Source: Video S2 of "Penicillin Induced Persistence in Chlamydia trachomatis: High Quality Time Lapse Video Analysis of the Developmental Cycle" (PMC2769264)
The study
The authors use time-lapse microscopy of live cells, electron microscopy, immunofluorescence and DNA assays to examine how adding or removing penicillin affects C. trachomatis, a bacterium that grows inside host cells in a compartment called an inclusion. Infectious elementary bodies (EBs) enter cells and become replicating reticulate bodies (RBs).

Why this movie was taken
It is the penicillin-treated counterpart of an untreated recording (Video S1). Host cells infected with strain L2/434/Bu have penicillin G (100 units/ml) present from the start of infection. The methods name the cells as BGMK (monkey kidney), but the Video S1 caption says McCoy, so the line is slightly unsure. Single panel, interference contrast, 37°C; no fluorescent marker is described, and the red tint is not explained. The drawn circle marks an infected cell. Images were captured at 1 min intervals and the methods give playback as 25 frames/s, but this file repeats frames, so its timing is uncertain. The exact start and end times and the scale are not stated. The last frame is almost black.

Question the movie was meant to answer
What do the bacteria, the inclusion and the host cell look like over time when penicillin is present from the start of infection?

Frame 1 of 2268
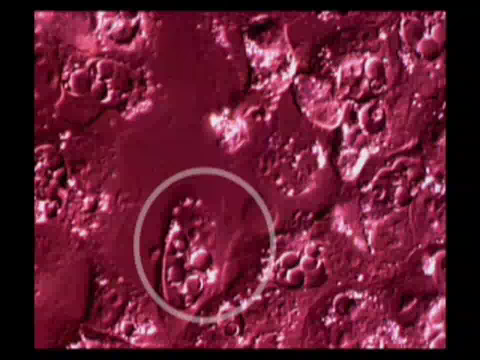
The host cells here carry *Chlamydia trachomatis*, which lives inside a membrane-bound inclusion and draws nutrients from the surrounding cytoplasm. Normally an infectious EB enters, becomes an RB about a micrometre across, and divides until the inclusion is crowded; RBs then turn back into EBs, which leave to infect new cells. Penicillin blocks the transpeptidases that cross-link peptidoglycan, which chlamydiae are known to need mainly at the division site. RBs can therefore keep growing and copying DNA without dividing, and EB formation stalls. The movie asks how bacteria, inclusion and host fare under that block.

The infection in this opening image is already well advanced, so it is probably a preview still rather than the start of the recording. The circled cell holds a few large, smooth, rounded bodies of unequal size, and neighbouring cells hold similar tight clusters, rather than a compartment packed with many tiny particles. These are most likely penicillin-enlarged RBs sharing an inclusion, although without a marker some could be host vacuoles or separate small inclusions. One body in the circled cell looks ring-like, so the bodies may differ in their contents. Many hosts remain spread and attached despite this load, while a few compact, highly refractile cells are probably rounding up or dying. Gaps in the monolayer may reflect earlier cell loss or simply sparse growth.

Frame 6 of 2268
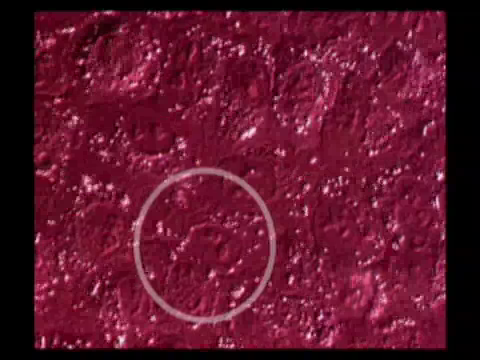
The host monolayer now looks intact and in an early stage of infection: flat, closely packed cells, several with a smooth oval nucleus ringed by small refractile granules, probably lipid droplets and other organelles. The circled cell shows a nucleus-like outline with internal bodies that are probably nucleoli, and no recognisable inclusion.

Cells cannot clear such large bodies and close the gaps in a few frames, so the opening image is most likely a still from well into the recording that previews the outcome.

The lack of visible bacteria does not mean the cells are uninfected. EBs are only about 0.3 µm across and, in other work, travel along microtubules toward the centrosome near the nucleus, where they would be lost among host granules. Penicillin is known to spare entry and EB-to-RB conversion, so little difference from untreated cells is expected yet.

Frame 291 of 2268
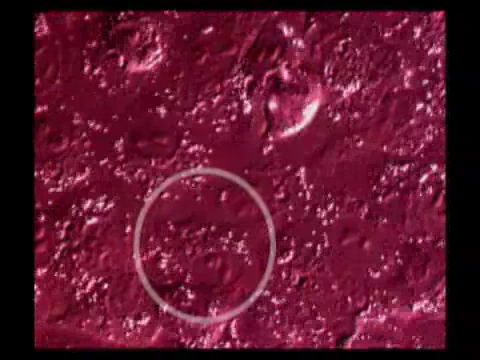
Two hosts outside the circle are pulling in from their neighbours, while the circled cell stays flat. The cell above and beside it thickens gradually, becomes a rounded mound, then turns angular with a steep, highly refractile edge and bright internal bodies. Contraction of cortical actomyosin with loss of adhesion would produce this shape. The smooth, steep rim and the cell's continued attachment fit mitotic rounding, but I see no chromosome plate or cleavage yet, so stress remains possible. A second cell, already raised earlier, also becomes more compact. Neither shows a recognisable inclusion, so I would not blame *Chlamydia* or penicillin yet.

In the circled cell, the nucleus and its nucleoli remain visible. Its granules, scattered around the nucleus before, now gather more densely along one side, and by the end of the interval a few faint, rounded bodies show among them. Inclusions are known to settle near the centrosome, so these could be early inclusions with enlarging RBs, but ordinary organelles would look similar. They are too faint here to judge any penicillin effect.

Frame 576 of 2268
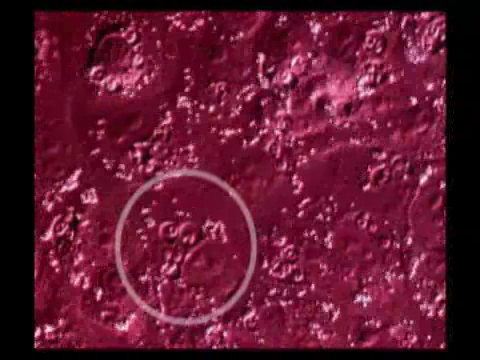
Penicillin-enlarged RBs now probably become visible. In the circled cell, a few small bodies amid the perinuclear granules become distinct at about 5 h, just before the on-screen 6 h post-infection mark. They then grow steadily into a cluster of smooth, ring-edged spheres against the nucleus, each a sizeable fraction of its width. Similar bodies enlarge in many neighbours. Growth without division fits blocked septal peptidoglycan synthesis: RBs keep adding membrane and cytoplasm but cannot split. The position fits inclusions gathering near the centrosome. Without a marker, I cannot tell whether each sphere is one RB or a small inclusion around it, nor whether they share a membrane; host vacuoles also remain possible.

The rounded host outside the circle probably divides. At about 5.5 h it splits into two mounds within a few minutes, and these then spread and flatten more slowly. Ring-like bodies in or beside the daughters suggest the dividing cell was infected; penicillin targets bacterial enzymes, leaving host division machinery untouched.

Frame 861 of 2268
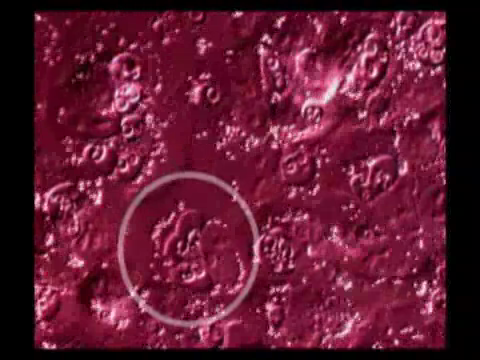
The inclusions now expand faster than their bacterial load multiplies, and in the circled cell they probably begin to fuse. Separate ring-edged spheres draw together beside the nucleus around the on-screen 12 h mark, then give way to a larger, lobed compartment holding a few big bodies. In other work, *C. trachomatis* inclusions fuse at about this stage using the bacterial membrane protein IncA. Tight packing could look similar, since no membrane is labelled.

Neighbours show the architecture more clearly: a smooth outer boundary, probably the inclusion membrane, encloses one or a few rounded bodies, probably enlarged RBs. My earlier note was too quick to read the visible spheres as RBs; many are probably small inclusions around them. One neighbour still carries several separate inclusions, so any fusion is uneven.

This growth without a crowd of small RBs fits penicillin blocking division while membrane supply continues. Host granules line the inclusions, and the circled cell stays flat, its nucleus intact.

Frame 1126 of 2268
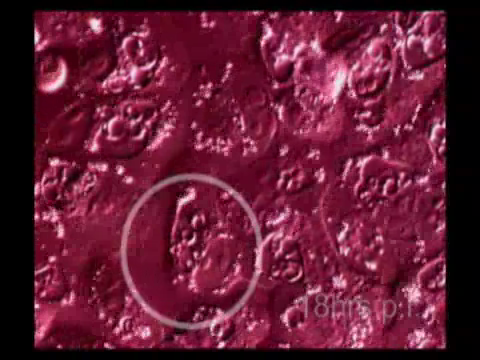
Inclusion fusion now gets its clearest support, in the neighbour that still held several separate compartments. Two ring-edged inclusions beside its nucleus first press together, then join a third nearby, and by the on-screen 18 h mark one broad, smooth outline encloses several large spheres. Because the spheres stay distinct inside, the inclusion membranes have probably merged while the enlarged RBs have not. One sphere becomes clearly larger, which fits continued growth without division, and no crowd of normal-sized RBs appears.

The circled cell's inclusion stretches along the nucleus and then shows several rounded bodies of unequal size. The extra small ones could be RBs coming into focus, late-starting bacteria or fragments budding from larger forms; I cannot tell which.

A host to the right of the circled cell probably dies at about 15 h. It is flat, with nucleoli and a small ring-edged body beside its nucleus, then snaps into a steep dome within about 4 minutes and soon loses that relief. No nucleus or paired daughters reappear, and the coarse granules left behind hold almost the same pattern for about three hours while a neighbouring inclusion keeps shifting. That fits lysis better than mitosis or re-spreading. The ring-edged body suggests the cell was infected, but penicillin's part is unknown.

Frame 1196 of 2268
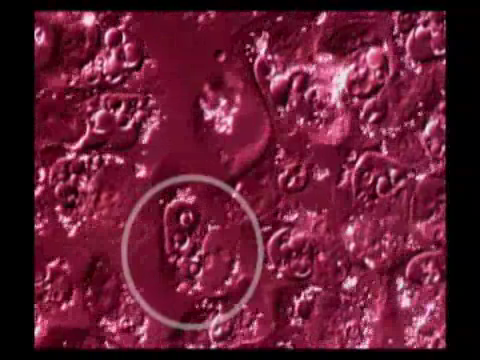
The host just above the circled cell abruptly collapses and probably lyses, while the bacteria continue their slow enlargement. It starts flat, with granules scattered beside its nucleus. At a little over 19 h it contracts within about 8 minutes into a steep dome, sweeping its granules to one side and leaving tiny bodies at its former margin, perhaps membrane remnants. A smooth balloon swells beside the granules, then spreads and loses its relief over about the next half hour. No cleavage, daughters or nucleus follow, and what remains is a compact granule cluster. Detachment of the plasma membrane, fluid entry and leakage would fit this sequence better than mitotic rounding. The cell showed no clear inclusion beforehand, so neither infection nor penicillin is an obvious cause.

In the circled cell, the inclusion's end beside the nucleus becomes broad and smoothly rounded around a distinct ring-edged sphere, probably an enlarged RB, with smaller bodies packed behind it. This mixture of sizes persists, again without filling with normal-sized RBs, so division still appears blocked or strongly impaired.

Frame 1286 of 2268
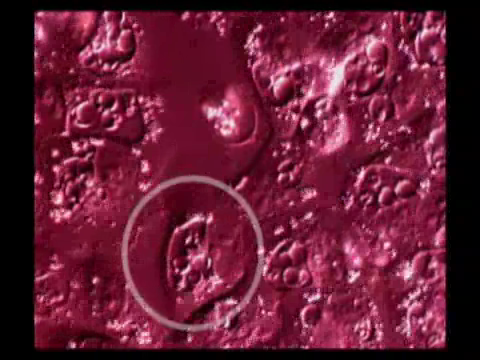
The inclusions keep remodelling around a small, stable set of enlarged bacteria. In the host up and left of the circled one, the inclusion draws in a tapering extension and becomes a broad compartment with a smooth, apparently empty area to one side. Its largest sphere and smaller companions stay separate, so membrane and fluid are probably being added without matching RB division. Immediately right of the circled cell, several rounded bodies also become distinct inside one boundary.

The circled inclusion shortens and turns angular at its upper end, while the ring-edged sphere there gradually loses definition. That RB may have shifted, changed shape or left the focal plane; I see no clear lysis or division.

The host that collapsed earlier shows no recovery. Its compact granule cluster keeps nearly the same pattern, as expected once no active cytoskeleton is left to rearrange it. A smooth curved rim gradually appears beside the granules; this is probably leftover membrane drawing in around the remnant, since no nucleoli or spreading edge returns with it.

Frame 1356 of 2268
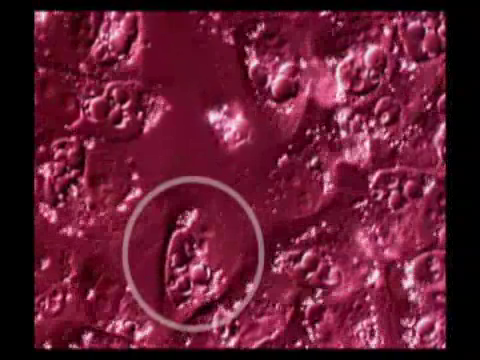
The surviving hosts keep moving and reshaping their inclusions, while the enlarged bacteria persist with no sign of a division burst. In the circled cell, the inclusion's blunt upper end narrows to a granule-tipped taper. A large rounded body becomes distinct lower down and stays visible among smaller ones, so it is probably an RB shifting or coming into focus rather than newly formed. To the right, a neighbour's two big spheres stay separate throughout.

The inclusion up and left becomes slightly more compact, and its smooth area moves from one side to lie along its base. The space around the RBs therefore persists while host tension or motion changes its shape.

The collapsed host above the circle stays inert. Its granule cluster hardly rearranges, while the curved rim beside it shrinks onto the granules and disappears over about an hour, as leftover membrane settling would. The raised margin farther out also flattens, but it may belong to a neighbour. Farther right, host edges retract or slide apart around a smooth, angular area, probably through ordinary motility.

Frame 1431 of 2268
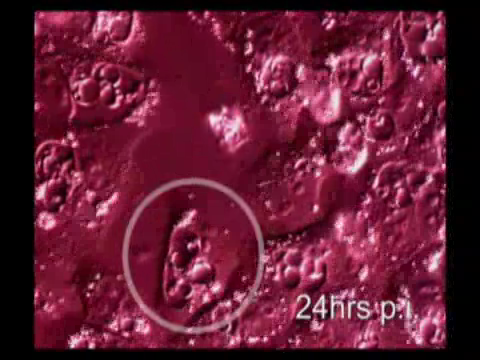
By the on-screen 24 h mark, these inclusions still hold a few enlarged bacteria. In other work, untreated L2 inclusions are crowded by now and RB-to-EB conversion has begun, so the contrast fits a sustained division block, although EBs are too small to rule out here. In the circled cell, the rounded bodies separate and stand out along the inclusion, with a smooth gap between them; repositioning explains this more simply than new growth. Just to the right, two prominent spheres give way to a cluster of three or four, probably RBs shifting or coming into focus, since I see no constriction that would show division.

The upper-left inclusion moves and lengthens with its large spheres intact. Farther right, another inclusion loses its smooth spheres and becomes a compact, rough cluster, perhaps through rotation, focus or RB damage. Near it, a host draws into a steeper, refractile mound, which could be early death or rounding for mitosis. The circled host stays flat, so damage is not general.

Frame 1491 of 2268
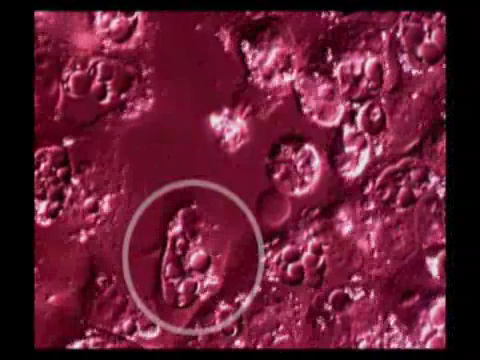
A host between the circled cell and the refractile mounds suddenly loses its spread shape, probably the start of death. It stays flat and thin-edged at first, then within about 12 minutes by the spacing of the on-screen marks it becomes a sphere with a smooth, clear bleb beside it. The bleb widens and fades, while the sphere's fine granules give way to coarser clumps. Plasma membrane has probably torn away from the actin cortex and filled with fluid, as happens in necrotic swelling. Mitotic rounding fits the sphere but not so readily a large, persistent bleb. Small bodies seen before the collapse could be chlamydiae or vacuoles, so I cannot assign the cause to infection or penicillin.

The circled host remains spread, and its inclusion and the neighbour's four-sphere cluster keep their enlarged RBs without visible division. The inclusion I described as turning rough briefly shows smooth spheres again, favouring rotation or focus over RB damage.

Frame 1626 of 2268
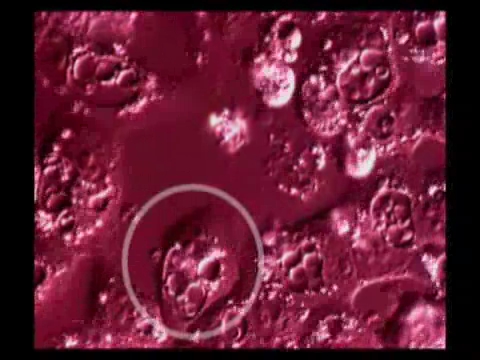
The collapsed host has now probably lysed, and an infected neighbour rounds up. In the first, the steep outline and the bleb vanish early, leaving a flat patch of coarse granules that hardly changes afterwards. Loss of relief with fixed debris fits plasma membrane rupture and leakage of cytoplasm, which supports necrotic-type death over mitosis. The second host, above and to its left, held the inclusion whose smooth spheres had briefly returned. It contracts over a longer period, develops blebs, turns highly refractile and ends as a compact ball. It does not lose its relief, so stress rounding, mitosis and early death all remain possible, and the cause is not shown.

The circled host stays attached. Its inclusion gradually withdraws the granule-tipped upper taper and becomes a compact, broad oval, perhaps as host tension changes, while its large rounded bodies persist. To the upper right, an inclusion gains a smoother, wider outline and a distinct ring-edged body; growth, rotation or focus could all contribute. The four-sphere cluster survives too. Still no crowd of small RBs appears, so host death is patchy while the division block holds.

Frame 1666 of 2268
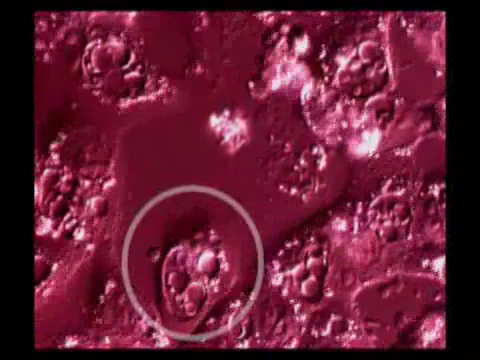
The compact, refractile host now abruptly loses its spherical shape. It stays a ball for most of the interval, then within about 8 minutes becomes an irregular, still refractile mass with projections on either side. Renewed adhesion and spreading would fit, but late rupture or tugging by a neighbour could look similar, and there is no cleavage. The collapsed host beside it remains a fixed patch of granules, unlike this cell, which supports the collapsed host's lysis.

The inclusions hold their enlarged RBs while their hosts reshape around them. In the circled cell, one sphere against the granules becomes rounder and better defined, probably by turning or coming into focus. The upper-left inclusion changes gradually from elongated to rounder, with its large bodies repacked. Far right, another inclusion shows more small rounded bodies than before. Focus is the likeliest reason, although uneven division or budding of RBs cannot be excluded.

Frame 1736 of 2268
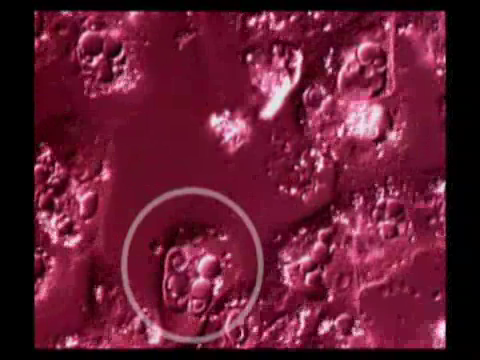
The refractile host is probably still alive, which argues against late rupture. Its irregular mass keeps changing shape, extending thick, steep-edged arms that consolidate into one long ridge, while a thinner granular region opens beside it. Adhesion and actomyosin tension are probably spreading it unevenly, though tugging by neighbours could contribute. The lysed cell beside it stays a fixed granular patch.

A second host, just below the upper-right inclusion, contracts in turn. Its bright end thickens gradually, then its body draws into a compact dome, leaving granules outside its margin. A ring-edged internal body becomes hard to see as the cell thickens. Mitotic rounding or early death would both fit.

In the circled cell, two large spheres that were already separate come to lie against each other, so this is contact rather than division. Another ring-edged body sharpens at the inclusion's edge, probably by shifting focus. The upper-left and upper-right inclusions also keep their large spheres, so the division block appears to persist through host upheaval.

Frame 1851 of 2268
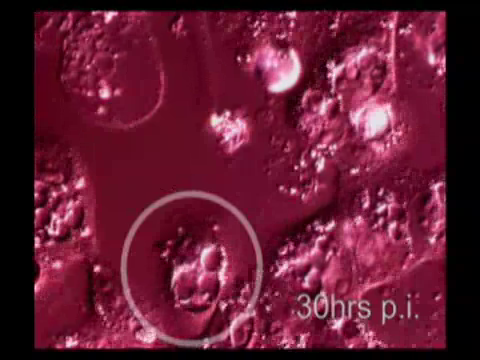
Another host, holding the upper-left inclusion, now probably dies by necrotic-type swelling. Its large spheres stay distinct until shortly before the on-screen 30 h mark, then within about 20 minutes a smooth, thin-edged balloon bulges from one side and gains a sharp rim. The contents flatten into scattered low-relief bodies with one ring remaining, so the inclusion has probably ruptured or collapsed and some enlarged RBs may have lysed. Broad lamellar spreading fits less well. This host was clearly infected, but penicillin's contribution is unresolved.

The refractile ridge rounds up again into a steep-edged ball, weakening my reading that the cell was re-spreading. The second contracting host pushes out a smooth bulge, then becomes a bright compact mound; without cleavage, early death gains some support over mitosis.

The circled host stays attached while its inclusion becomes more compact. Its large RBs pack together and the upper ring-edged body disappears, perhaps through focus or lysis. No burst of small RBs appears.

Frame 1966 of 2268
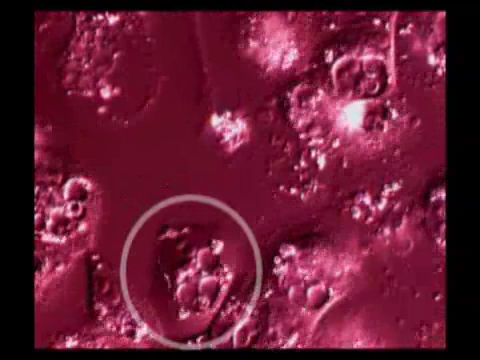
Two hosts that looked alike now part ways. The refractile ball keeps its sharp, steep edge for half the interval, then within about 12 minutes becomes a blurred, granular mass. Rupture would fit, but the blur suggests that some of the cell has lifted out of focus, so its death is not settled. The second contracted host instead opens out: its bright mound narrows to a wedge while a rounded lobe emerges and gradually reveals several bodies inside, probably an inclusion with enlarged RBs. That partial relaxation weakens my leaning toward early death, although the cell remains strained.

The ballooned host lies flat with its granules in an almost unchanged pattern, as expected of a lysed remnant; its rim fades, perhaps through focus. The inclusion above the wedge gains a smooth, sharp boundary around ring-edged bodies, through expansion, reduced host compression or better focus.

The circled host stays attached. Its inclusion becomes looser and more irregular, with separate large spheres and smaller bodies, probably mostly repacking. No RB visibly constricts or divides, so the block appears to hold.

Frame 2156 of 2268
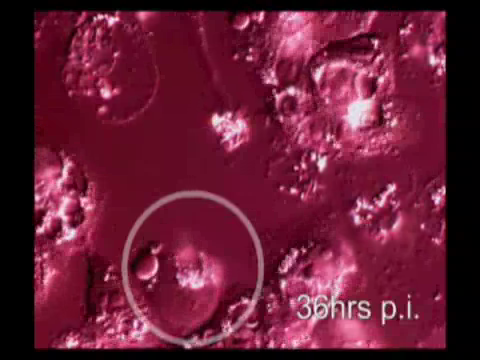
The circled host, attached until now, probably undergoes necrotic-type death about an hour before the on-screen 36 h mark. Its margin first draws inward, leaving tiny membrane remnants, and the cell contracts while the large RBs stay distinct. Over about the next half hour it blebs vigorously: the large bodies become lost among coarse granules, two smooth spheres appear outside, and one of them vanishes as a balloon swells around the granules. The balloon then loses relief. The other sphere persists beside the remnants; each could be a released RB or a swollen host bleb. In other work, laser rupture of inclusions is followed within 15 to 30 minutes by blebbing, contraction and necrotic lysis (PMC5353685). Here contraction begins before the spheres are lost, so which membrane failed first is unclear. No crowd of normal-sized RBs is exposed, but free EBs would be hard to see.

Elsewhere, the upper-right inclusion broadens as its host's edge pulls away, while the left-hand host's large bodies repack and survive. The ballooned host's rim sharpens again while its granules stay fixed, so the rim's contrast probably follows focus. Host deaths now accumulate, but penicillin's share cannot be separated from infection or culture stress.

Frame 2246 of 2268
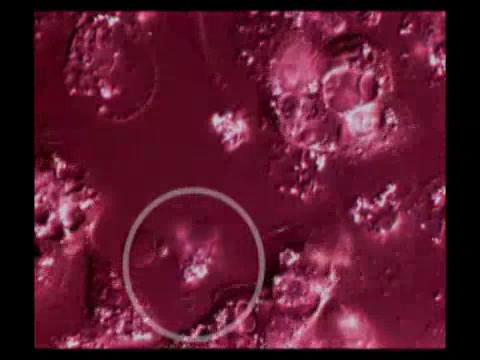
The circled host's death now runs to completion, and lysis gains support. Its balloon loses its outline early, leaving a fixed patch of coarse granules with no recognisable RBs. The smooth sphere outside fades gradually to a faint rim, then nearly vanishes. Loss of refractive contrast suggests its contents leaked or equilibrated with the medium, which fits a swollen host bleb somewhat better than an intact RB, though a lysing RB remains possible.

Surviving hosts keep contracting around their inclusions. The one right of the circle pulls into a narrow, tense strand beside a ring-edged body, probably by actomyosin tension against remaining adhesions. The upper-right inclusion rounds up with its large bodies still distinct, and several rounded bodies become clearer in the neighbouring compartment, probably by repacking or focus. To the end, no crowd of normal-sized RBs appears, consistent with a sustained division block; penicillin's share in host death needs the untreated comparison.

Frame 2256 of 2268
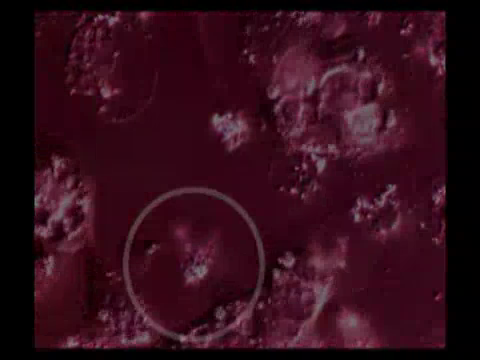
The system is close to its end state, with dead hosts inert and surviving hosts still holding enlarged RBs; the overall darkening is the movie's closing fade, so weaker outlines here are not evidence of further lysis. The circled host's granular remnant keeps its shape, as expected once no intact membrane or active cytoskeleton is left to move it. A tiny fragment beside it shifts to and fro, probably as loosely tethered debris.

The upper-right inclusion still contains a large rounded body with a smaller one pressed against it, and neither constricts or divides. The rounded bodies in the adjoining compartment shift in relief, probably through slight host movement or focus. Their persistence beside lysed hosts shows that host fate varies at this stage, while the RB division block still appears to hold. The fade hides anything subtler, including any EBs.

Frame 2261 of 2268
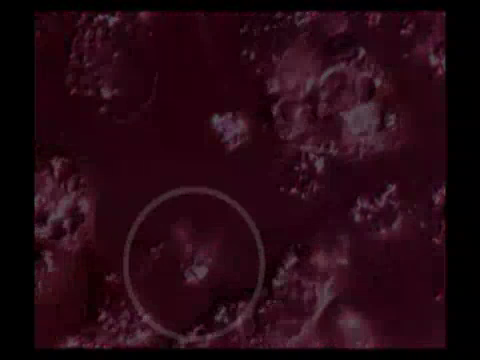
No new biological event is visible over these last few frames: the infected cells stay as they were while the closing fade deepens. The upper-right host still encloses a large, curved-edged body with a smaller rounded one against it. These are probably enlarged RBs, or an RB within its inclusion, and neither constricts, divides or bursts. Their softer edges and the fainter rim of the earlier ballooned host follow the fade, so they do not show membrane failure. The circled host's remnant stays in place, as expected of lysed debris.

The system therefore ends with a few oversized bodies in surviving hosts beside dead ones, consistent with RB growth uncoupled from division. Persistent shape does not prove these RBs are viable. In other work such forms can resume division once penicillin is removed, but this movie does not test that.

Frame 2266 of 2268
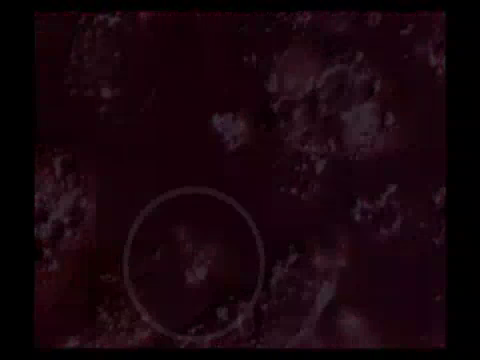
The infected cells do not visibly change over these last few frames; the fade now removes most of the contrast. The upper-right host still encloses its large, curved-edged body, probably an enlarged RB or the inclusion around one, and the circled host's lysed remnant keeps its place and shape. The thin rim of the earlier ballooned host is almost lost, but faint outlines disappear first in a fade, so this is no evidence of membrane breakdown.

The end state therefore stands: some hosts have probably lysed, while others still hold a few oversized bodies and no visible crowd of normal-sized RBs. That fits penicillin blocking division while RB growth continued. Whether the remaining RBs are alive, whether any EBs formed, and how much penicillin contributed to host death cannot be settled here.

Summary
*Chlamydia* depends on its host for nutrients and membrane, while bacterial division needs septal peptidoglycan that penicillin disrupts. After an opening still that matches the state at about 25 h, the movie starts with flat hosts and no recognisable bacteria. From about 5 h, smooth bodies appear beside host nuclei and enlarge; these are probably small inclusions around swelling RBs. One host divides at about 5.5 h. Between about 12 and 18 h, neighbouring inclusions press together and probably fuse, while the spheres inside stay separate. From 18 h onward, inclusions shift and reshape with their hosts but keep a few oversized bodies of unequal size, and no crowd of normal-sized RBs appears. Host loss is scattered but repeated: single cells collapse suddenly and probably lyse at about 15, 19, 25, 30 and 35 h, the last being the circled host. Most balloon or bleb and leave fixed granules. Other hosts still hold enlarged bodies when the movie fades out.

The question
The movie answers this partly. With penicillin present, the bacteria probably appear as a few large, rounded RBs of unequal size (frames 1126, 1491, 1966). Inclusions grow, probably fuse and change shape, but never visibly fill with small RBs (frames 861 to 1966). In the untreated Video S1, the circled inclusion instead becomes finely grained and then packed by about 24 to 40 h. Other work on L2 with the same penicillin dose also found no more than 4 to 6 aberrant RBs per inclusion, with free space (PMC4113379). Hosts can divide, move and stay attached for a day or more, though several collapse from about 15 h (frames 905, 1165, 1491, 1801, 2117). The division block is well supported but inferred: nothing labels bacteria, membranes or DNA. The movie cannot exclude EBs, prove RB viability or show that penicillin caused host death. Video S1 also has rounded hosts, but its cells are much sparser, so matched and drug-treated uninfected cultures are needed.

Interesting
1. Inclusions probably fuse without their RBs dividing (frames 861 to 1126), so fusion may not need a large bacterial population. The timing is close to the roughly 12 to 14 h reported without penicillin (PMC3750546). Confidence is moderate, as tight packing can mimic fusion. Labelling IncA and the inclusion membrane in live cells, with and without penicillin, would test this.

2. One inclusion holds bodies of very unequal size (frames 1126, 1966). RBs might differ in when they began growing or in drug response, or large forms might bud. The size mixture is clear, its cause is not. Tracking fluorescent bacteria in three dimensions, with DNA and septal peptidoglycan labels, would separate these from focus effects.

3. The circled host contracts while its large spheres are still distinct, then blebs, loses them and balloons within about half an hour (frames 2085 to 2117). Inclusion rupture can trigger necrotic host lysis in other work (PMC5353685), but here host failure might instead destroy the inclusion. An inclusion-membrane reporter combined with a dye that enters leaky cells would show which fails first; caspase and calpain inhibitors would test the pathway.

